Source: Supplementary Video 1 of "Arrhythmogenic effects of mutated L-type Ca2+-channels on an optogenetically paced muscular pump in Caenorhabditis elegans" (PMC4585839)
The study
The authors use the C. elegans pharynx, a rhythmic muscular feeding pump, as a simple stand-in for the heart. They express the light-gated channel channelrhodopsin-2 (ChR2) in pharyngeal muscle, apply blue light pulses, and study ion-channel mutants and a drug.

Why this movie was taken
It shows the preparation used for electrical recording (electropharyngeogram). The head is cut off just behind the terminal bulb of the pharynx, which exposes the posterior pharynx, and the tip of the head is sucked into a glass suction electrode. The opening label reads "Optical pacing of pmyo-2::ChR2"; the strain is probably otherwise wild type, but this is not stated. Single panel. The green appears to be the colour of the viewing light, not a reporter; this is not stated. The recording includes a part without pacing and parts with pacing at 1, 2 and 4 Hz. Pulses in the study are 470 nm, usually 10 or 35 ms. No clock or scale bar is visible, and the frame interval is not given.

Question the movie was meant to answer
How does the exposed pharynx move with and without light pulses, and does its movement relate to pulse frequency?

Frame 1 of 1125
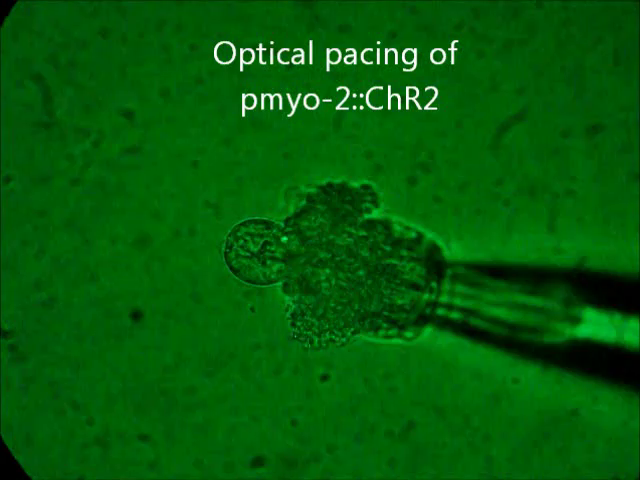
The pharynx here is a nearly isolated muscle pump. Its terminal bulb, the rear chamber, bulges as a smooth, rounded ball from the cut end of the head, while the head tip is held in the suction electrode. The dark, granular tissue between them is probably body wall and other head tissue pushed back around the rest of the pharynx, which it hides. Inside the bulb, the dark folded structure is most likely the grinder, the cuticular plates that crush bacteria.

From other work, pharyngeal muscle cells are electrically coupled and fire long, calcium-dependent action potentials, loosely like heart muscle. Radial filaments then shorten, opening the lumen and moving the grinder plates; potassium currents, notably through EXP-2, end each contraction. The MC neurons normally set a fast rhythm, but the muscle can also pump without them. Here the myo-2 promoter puts ChR2 in the muscle itself, so blue light should depolarise it directly, testing whether each pulse can trigger a pump and how fast the muscle can follow.

The bulb looks intact, with a sharp outline and clear internal structure, so the preparation seems usable. One frame cannot show whether it is pumping, or whether the grinder is at rest or in mid-stroke.

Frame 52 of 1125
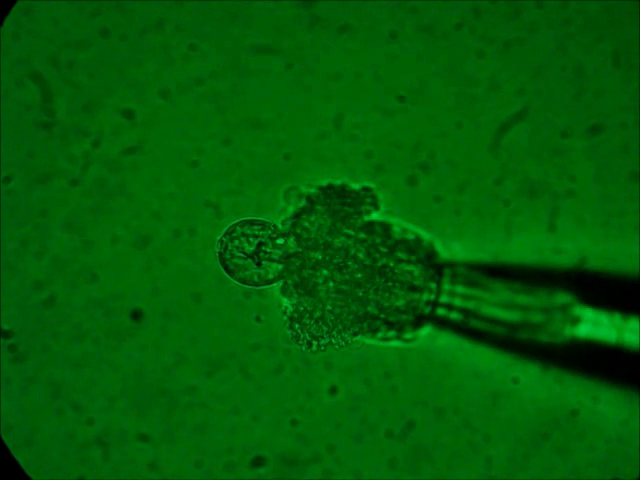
The terminal bulb slid slightly backward out of the surrounding tissue and stayed there, which looks more like slow repositioning than pumping. Its rear edge moved out gradually over about the first half of the interval and then held. The bright spot at its neck followed by a smaller amount, while the upper tissue mass hardly moved, so more of the bulb and neck is now exposed.

A pump would be a fast twitch with grinder movement and then recoil, and no such cycle appears in these samples, though a brief one could fall between them. The push probably comes from slow tension in the remaining body wall muscle or from settling under suction; slow relaxation of the pharynx itself is also possible.

The grinder region now shows a clearer three-armed figure, fitting the pharynx's threefold symmetry, but a small tilt or focus change could explain that without a stroke. No pacing rate is marked here, so the movement cannot be tied to ChR2 activation.

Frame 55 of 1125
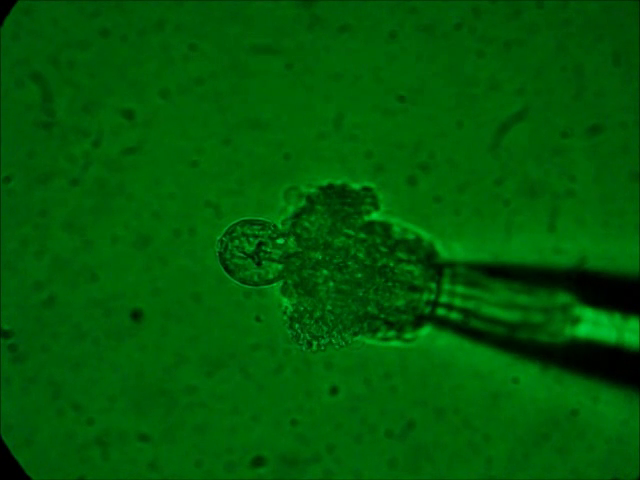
The pharynx stayed quiet over these three frames. The terminal bulb kept its outline and its more exposed position, the three-armed grinder figure looks essentially the same, and the head tissue held in the electrode did not move. The backward slide has therefore stopped without recoil, at least for now, which supports slow repositioning over a pump, since a pumping bulb would be expected to spring back as its muscle relaxes.

The muscle is probably resting between action potentials, with its radial filaments relaxed. A sustained contraction could also look still, and the frames alone cannot exclude it. So short a stretch says little about the spontaneous rhythm: a dissected pharynx often pumps slowly or irregularly, so a pause like this is not evidence that the muscle is damaged or that ChR2 has failed to drive it.

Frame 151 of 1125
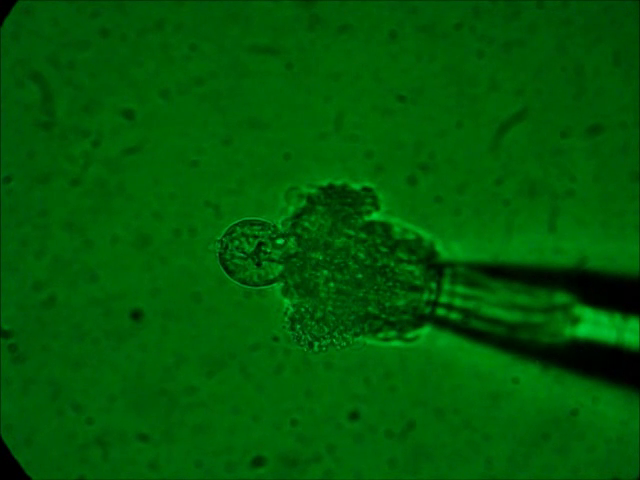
The pharynx fires a short burst of spontaneous pumps near the end of this stretch, before any pacing label has appeared. The terminal bulb makes full strokes at about frames 113, 117 and 127, with a weaker one possible near 121. In each, the bulb jumps rearward and slightly sideways, the three-armed grinder figure is replaced by fine streaks, and it starts to re-form within about two to four frames. The streaks are probably partly smear from fast movement. The uneven spacing fits muscle firing on its own rhythm or under its remaining pharyngeal neurons, rather than a regular outside trigger.

A slower round trip runs underneath. The bulb drew toward the head tissue from about frame 55, without losing its grinder figure, and stayed in from about 71 to 109. It returned outward during the burst and was almost back at its starting position by about 131. The backward slide I called slow repositioning without recoil may have been the outward half of a similar excursion. The torn tissue around the neck moves the same way by a smaller amount, so body wall tension or suction probably carries the pharynx along.

Fast strokes and slow shifts are therefore different things: the grinder figure vanishes and returns only in the strokes. With no pacing label present, the burst is the spontaneous baseline to compare with pacing.

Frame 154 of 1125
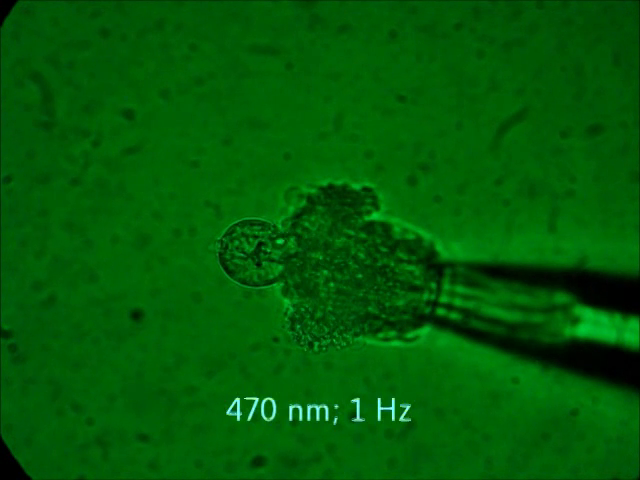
The pharynx has not yet responded as the movie enters its 1 Hz, 470 nm pacing section. The terminal bulb keeps its extended position, the three-armed grinder figure stays distinct and the head tissue in the electrode does not move, so the muscle is probably still at rest.

This does not count against ChR2. Pulses at 1 Hz are a second apart, and three frames probably cover only part of that gap. No flash is visible, so it is unclear whether a pulse has been delivered; a filter could also hide it. Once one arrives, ChR2 should pass cations into the muscle within milliseconds, but a pump needs that current to reach the action potential threshold, after which calcium entry drives contraction.

Since the label appears only now, the earlier stretch was probably the unpaced part. The irregular burst of strokes there was therefore probably spontaneous, and light-driven pumping should stand out from it by its even timing.

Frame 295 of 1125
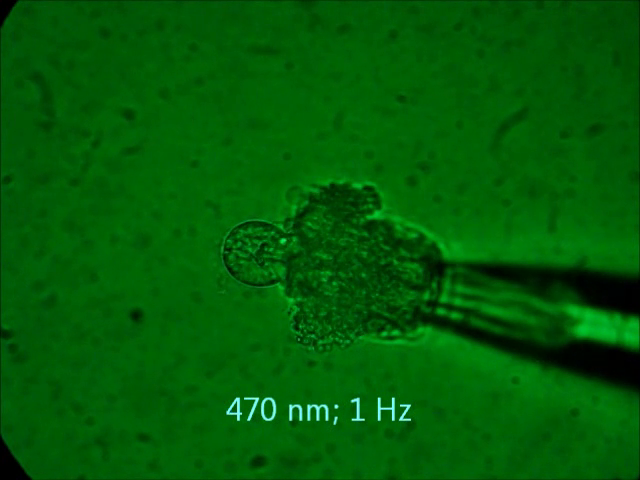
The terminal bulb now pumps at an even beat under the 1 Hz label. It makes five full strokes, at about frames 177, 201, 227, 251 and 277, close to 25 frames apart each time. In each stroke the bulb jumps rearward and slightly sideways by about 5 to 7% of its diameter, the grinder figure dissolves into streaks and moves rearward with it, and the three-armed form is back within about two to six frames. Between strokes the grinder figure stays recognisable.

This regularity contrasts with the uneven spontaneous burst and is what ChR2 pacing predicts: each pulse depolarises the muscle to threshold, a calcium action potential shortens the radial fibres, and potassium current ends it long before the next pulse. If each stroke answers one pulse, the movie runs at about 25 frames per second. No flash is visible, so pulse times cannot be read directly; the first stroke comes about 24 frames after the label, roughly one pulse interval.

A slower movement rides underneath: the bulb is drawn toward the electrode by about frame 223, eases out by about 265 and is in again by 295. The torn tissue around the neck shifts with it, but hardly moves during the strokes. The *myo-2* promoter is specific to pharyngeal muscle, so light should not drive the body wall directly, and the slow shift is probably body wall tension or suction.

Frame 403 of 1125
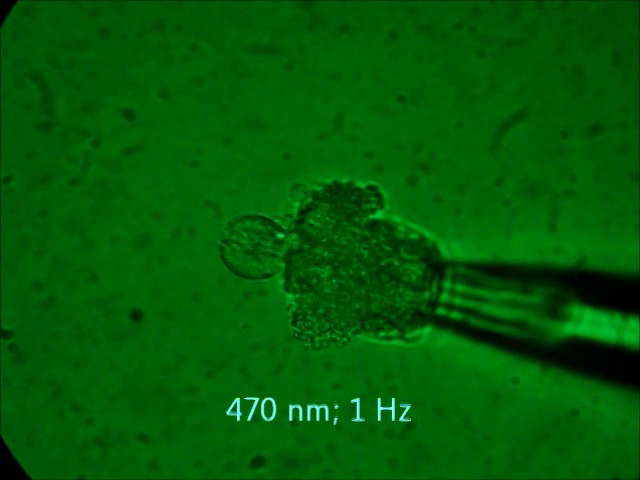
The terminal bulb keeps to the same even beat until the end of the 1 Hz section. Five more strokes come at about frames 301, 327, 353, 377 and 401, again about 25 frames apart, which makes ten since the label appeared. In each the grinder figure dissolves into streaks and the bulb jumps rearward and slightly sideways. The three-armed figure then returns and stays until the next stroke. No beat is skipped or added, so the muscle probably follows every pulse, with ample time at this rate to repolarise, clear calcium and relax.

The movie stands in the tenth stroke at frame 403: the grinder figure is gone and fine streaks cross the bulb. These may be radial fibres under tension, but smear from fast movement probably contributes.

The head tip in the electrode changes on a different schedule. It formed a clear rounded end over much of this stretch and looks blurred by 403, but it does not jump with individual strokes. Coupled muscle would be expected to contract at both ends almost together, so either the corpus contracts too weakly to show here or its movement is hidden inside the electrode. In other work, direct light stimulation of pharyngeal muscle with the neurons silenced contracted the terminal bulb but usually not the corpus [PMC4791602]. The slow change at the tip, like the slow drift of the bulb, is more likely body wall tension or suction.

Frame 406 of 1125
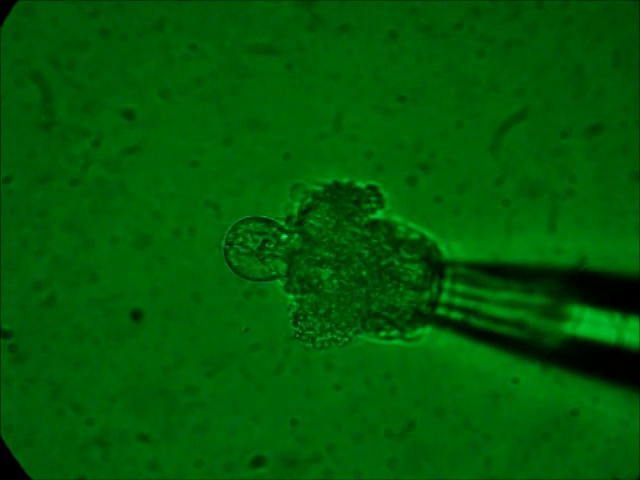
The terminal bulb relaxes from the tenth 1 Hz stroke. By frame 405 the streaks across it have given way to a recognisable, though irregular, grinder figure, and the bulb has drawn back toward the head; at 406 it still shows that texture. The recoil matches the nine strokes before it, as expected when potassium currents such as EXP-2 repolarise the muscle, calcium falls and the radial fibres let go.

The 1 Hz label disappears within the same few frames. The bulb returns to nearly the place it held before the stroke and the surrounding tissue shifts little, so an edit here is unlikely. The stroke fell on the beat of the series and was therefore probably driven by its last pulse; a pulse itself is still not visible.

The head tip in the electrode did not recover along with the bulb, which supports treating its slower changes as separate from the strokes.

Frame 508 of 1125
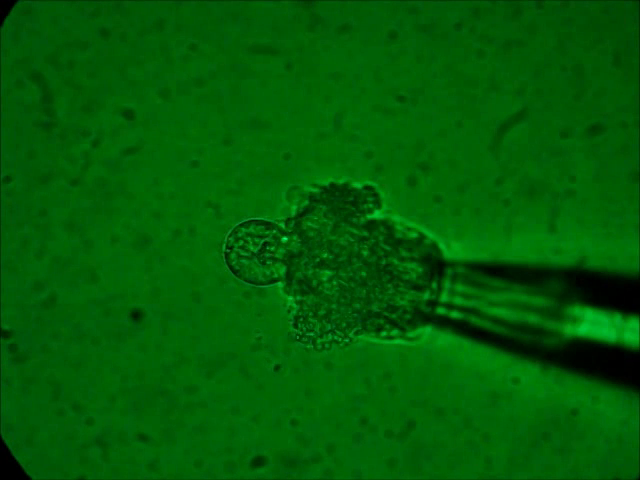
The pharynx stops pumping once the 1 Hz label has gone. Through this whole unlabelled stretch, as long as about four of the preceding beats, the terminal bulb makes no stroke: its irregular grinder figure stays recognisable throughout and the streaks do not return. A stroke lasts several frames, so one is unlikely to have been missed. The muscle is therefore probably at rest, repolarised with its radial fibres slack, and its own pacemaker activity is too slow or too sparse to fire here.

Small slow movements continue. The head tip's outline in the electrode shifts and blurs by turns, the torn tissue around the neck drifts slightly back and forth, and the bulb follows by a few percent of its diameter, including a slight sideways return up to about frame 440. The electrode and debris do not move with them. Body wall muscle or fluctuating suction could do this; pumping cannot, because there is none.

No pacing label is present, so this is probably an unpaced rest. The silence right after ten evenly spaced strokes is strong evidence that those strokes depended on light and were not a spontaneous rhythm that happened to match 1 Hz.

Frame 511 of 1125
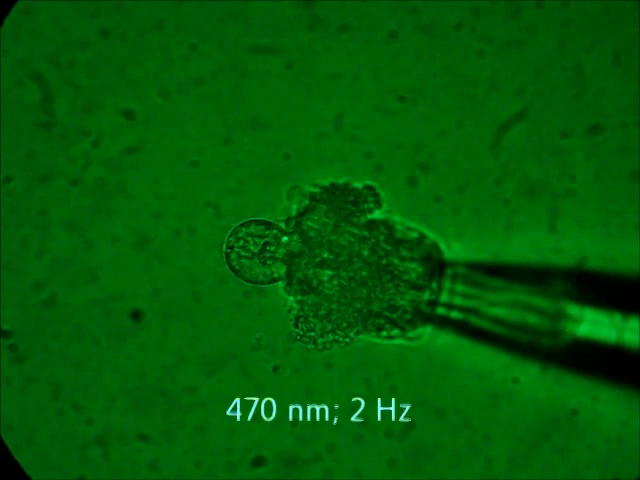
The pharynx has not visibly responded as the 2 Hz section begins. The terminal bulb keeps its outline and position, the irregular grinder figure is the same and the head tip in the electrode holds still, so the muscle is probably between contractions. Pulses at 2 Hz are half a second apart and no flash is visible, so three frames may simply fall before or between them.

The new label makes it more likely that the preceding unlabelled stretch was an unpaced rest, so the head tip's repeated shifts there were probably spontaneous or mechanical.

Doubling the rate halves the time the muscle has to repolarise, clear calcium and relax before the next pulse. In feeding worms the pharynx pumps at about 4 Hz, with action potentials lasting roughly 0.2 s, so healthy muscle should have time to recover at 2 Hz. Following would appear as grinder strokes coming twice as often as at 1 Hz, not as larger shifts of the whole bulb.

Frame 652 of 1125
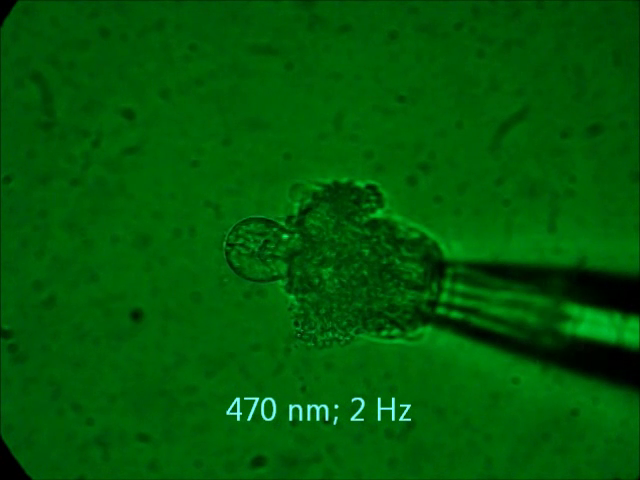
The terminal bulb pumps twice as often under the 2 Hz label. After a short wait the first stroke comes at about frame 525, and ten more follow by 649 to 651, close to 12.5 frames apart, half the 1 Hz spacing. Each has the same form: the bulb jumps rearward and slightly sideways, the grinder figure dissolves, and both recover in a few frames, so frame 652 catches the end of the eleventh stroke. None is missing. The muscle therefore repolarises, clears calcium and relaxes well within half a second, and the halved interval ties the rhythm to the light more firmly than 1 Hz alone could.

Strokes vary in size, and some, such as those near 551, 587 and 649, look weaker. Calcium entry or filament tension may differ from beat to beat, but the moment at which a frame catches a fast stroke would also change its apparent size.

Beneath the strokes the bulb slides slowly outward until about frame 610 and then draws back by 645. The torn tissue around the neck makes the same excursion, so the pharynx was probably carried by body wall tension or suction rather than lengthening and shortening itself. The head tip's rounded end sharpens and blurs over this time too, without jumping at each stroke.

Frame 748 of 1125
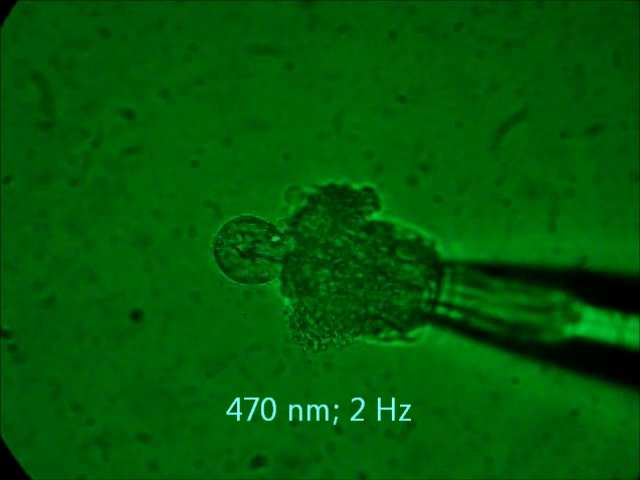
The terminal bulb keeps pumping at the 2 Hz beat, with no pause in this stretch. Strokes come at about frames 663, 675, 687, 699, 711, 725 and 737, and another peaks at 748 to 749, which makes nineteen since the label appeared. Each still dissolves the grinder figure and throws the bulb rearward by about 5 to 10% of its diameter, followed by recoil, so nearly ten seconds' worth of 2 Hz pulses causes no obvious fatigue.

The dark, elongated grinder figure at 748 is part of the latest stroke: the bulb has moved out and the plates are drawn rearward. This adds to a slow outward shift that starts near frame 735 and also carries the torn tissue around the neck, so body wall tension or suction probably supplies that part. The head tip looks clearer by then, but it does not move with the individual strokes.

The even spacing means that each action potential ends and the membrane recovers its excitability before the next pulse, as expected for muscle whose contractions normally last about 0.2 s.

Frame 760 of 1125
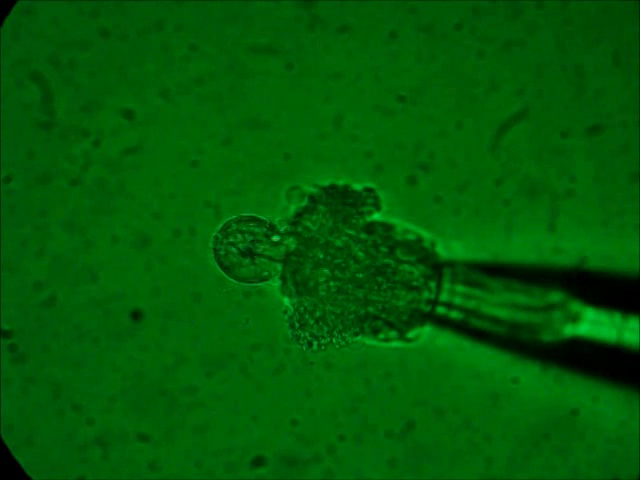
The terminal bulb goes from one contraction, through relaxation, into the next. At frames 748 to 749 the bulb is out and its grinder is drawn rearward; by 751 to 752 the grinder is a compact, dark, branched figure nearer the neck. It holds there through 756, then returns rearward and breaks into fine streaks by 760 to 761. The grinder travels somewhat farther than the bulb's rear edge, so the plates probably move inside the bulb as well as riding with it. Head tissue and the tip in the electrode barely move, which argues against body wall or suction as the cause.

In other work, contraction of the pharyngeal muscle rotates the grinder plates [PMC7239488]; here the contracted state is the rearward, streaked one, and the compact branched figure is rest.

The two strokes are about 12 frames apart, the same interval kept through the whole 2 Hz section, and the second is the twentieth. The 2 Hz label disappears just as it begins, but it falls on the beat, so it is probably the response to the last pulse rather than a spontaneous pump.

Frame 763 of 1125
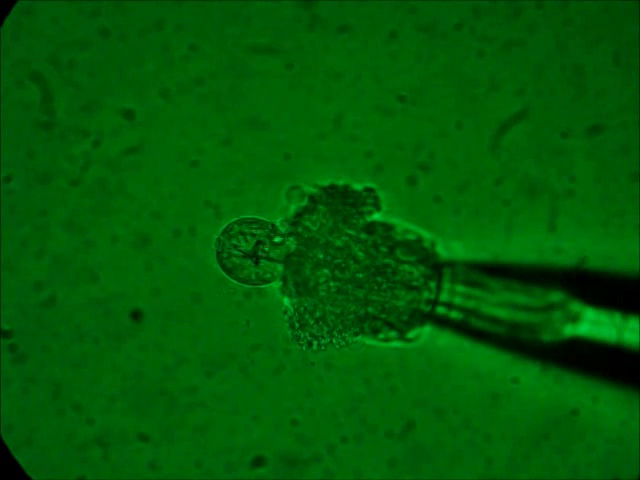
The terminal bulb relaxes, completing the twentieth stroke of the 2 Hz series. The fine streaks give way to a compact, dark, branched grinder close to its frame 752 to 756 form, and the grinder moves toward the neck by about twice as much as the bulb's rear edge. The plates therefore moved within the bulb, while the head tissue and tip in the electrode stayed still, so radial muscle letting go is likelier than a tug from outside. A slight sideways shift of the bulb means some roll could add to the change.

The streaked state lasted less than seven frames, which fits one brief action potential ended by repolarising potassium current, such as through EXP-2, better than a sustained contraction.

No pacing label is present at either end, but the stroke kept the interval of the nineteen before it, so it was probably evoked by the last 2 Hz pulse. A spontaneous beat at exactly that moment is possible but unlikely.

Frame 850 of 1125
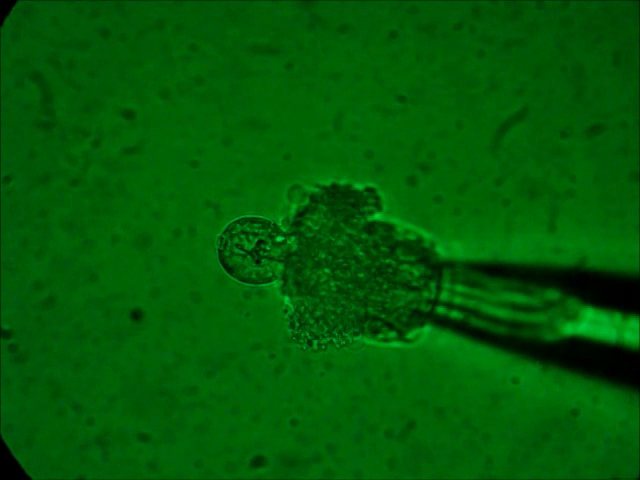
The pharynx is quiet through this unlabelled stretch, probably an unpaced rest between the 2 Hz and 4 Hz sections. The grinder stays a dark, branched figure throughout, and no stroke occurs in a time that would have held about seven beats at 2 Hz. This supports reading the compact form as relaxed muscle, because pharyngeal action potentials are normally too brief for a contraction to be held so long. By frame 850 the terminal bulb has eased slightly toward the head, but the grinder moves along with it rather than within it, so this is probably passive settling.

The tissue around the neck also stays nearly still, unlike during the previous rest, so the slow shifts there were intermittent rather than a constant rhythm.

For the second time pumping ends within about one beat of the pacing label. Brief action potentials and fast closure of ChR2 in the dark would both allow this. The muscle, or the neurons that remain with it, could still pump spontaneously, but they do not do so here, so the 2 Hz rhythm was almost certainly light-driven.

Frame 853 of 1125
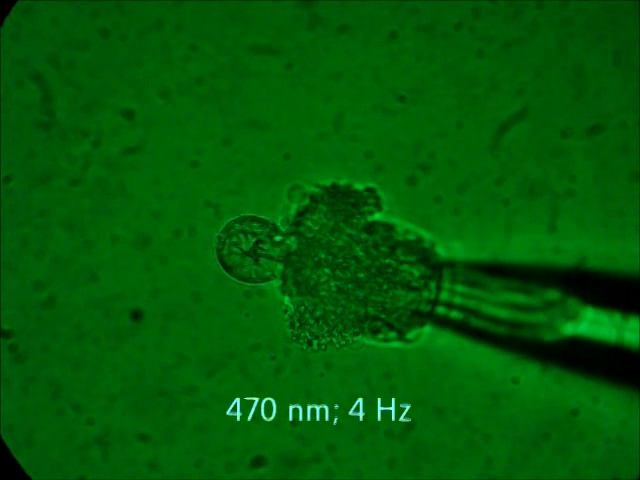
The terminal bulb probably begins a contraction just as the 4 Hz label appears. Between frames 851 and 852 it steps slightly rearward, exposing a little more neck, and its internal texture softens. The compact, branched grinder loses its rounded lower lobe and becomes a longer dark streak reaching rearward, and this holds into frame 853. The torn tissue around the neck and the head tip in the electrode stay still, so a pull from outside is unlikely. The streaky state at frame 760 is not fully reached, so this may be a partial or early stroke; a small roll of the bulb could also look similar.

Unlike the 1 and 2 Hz starts, this one coincides with a change, as expected if ChR2 current brought the muscle to threshold. But no flash is visible, and an edit at the label could join two moments. At 4 Hz, pulses come 250 ms apart, leaving little rest after an action potential of about 0.2 s, so incomplete relaxation or skipped beats become possible.

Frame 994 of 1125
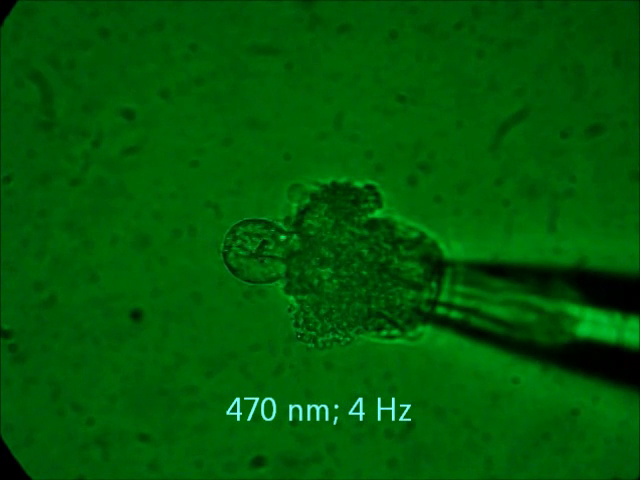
The terminal bulb beats fast and evenly under 4 Hz pacing. Strokes come about every 6.2 frames, half the 2 Hz spacing: 23 of them between about frames 855 and 991, with none missing. In each the bulb jumps rearward, the grinder figure dissolves or streaks, and the branched figure returns for a few frames before the next. The muscle therefore still repolarises and relaxes between pulses about 250 ms apart, so the beats do not fuse into one long contraction.

This is close to the rate of a feeding worm, in which a contraction lasts about 200 ms [PMC4791602]. The muscle has little spare time, and the strokes look somewhat smaller than at 1 and 2 Hz. Less complete recovery of calcium channels or filament tension could explain that, though at this speed frames may simply miss the peak of a stroke.

The whole preparation also shifts slowly: the bulb is farthest out until about frame 935, then is drawn toward the electrode by 994, and the torn lower tissue follows. Tissue and bulb move the same way, so changing suction or body wall pull is likelier than pharyngeal shortening, and this shift says nothing about ChR2.

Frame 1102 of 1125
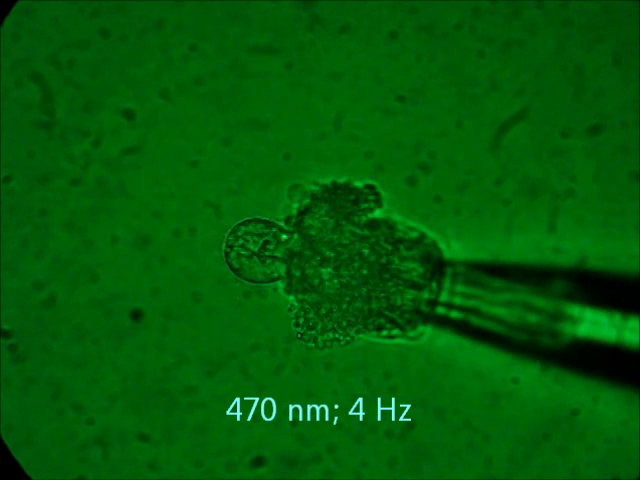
The terminal bulb goes on beating at 4 Hz, but its even rhythm breaks once. Strokes come at about frames 997, 1003, 1011, 1017 and 1023; then for about one second's worth of pulses, until 1053, there is no full stroke. A weak movement near 1027 and some stirring inside the bulb remain, while the grinder stays a mostly clear branched figure, so the muscle is probably relaxed rather than held contracted. Strokes return at about 1053, 1061, 1067, 1073, 1079, 1085, 1091 and 1097. Thirteen clear strokes fill about seventeen beats.

After the gap the strokes fall back in step with the earlier beat. That fits pulses going on throughout while about four failed to bring the muscle to a full contraction; an internal pacemaker would be more likely to restart at a new phase. Incomplete recovery of calcium channels at this rate could cause such failures. A brief loss of light is an alternative, because no flash is visible. The bulb and neck tissue also slide outward during the gap, so a small change in position or load may have contributed.

By 1102 the grinder is a broad, irregular branched figure and the bulb has been drawn in again. The muscle still contracts late in the section, with somewhat smaller strokes, so it is not exhausted.

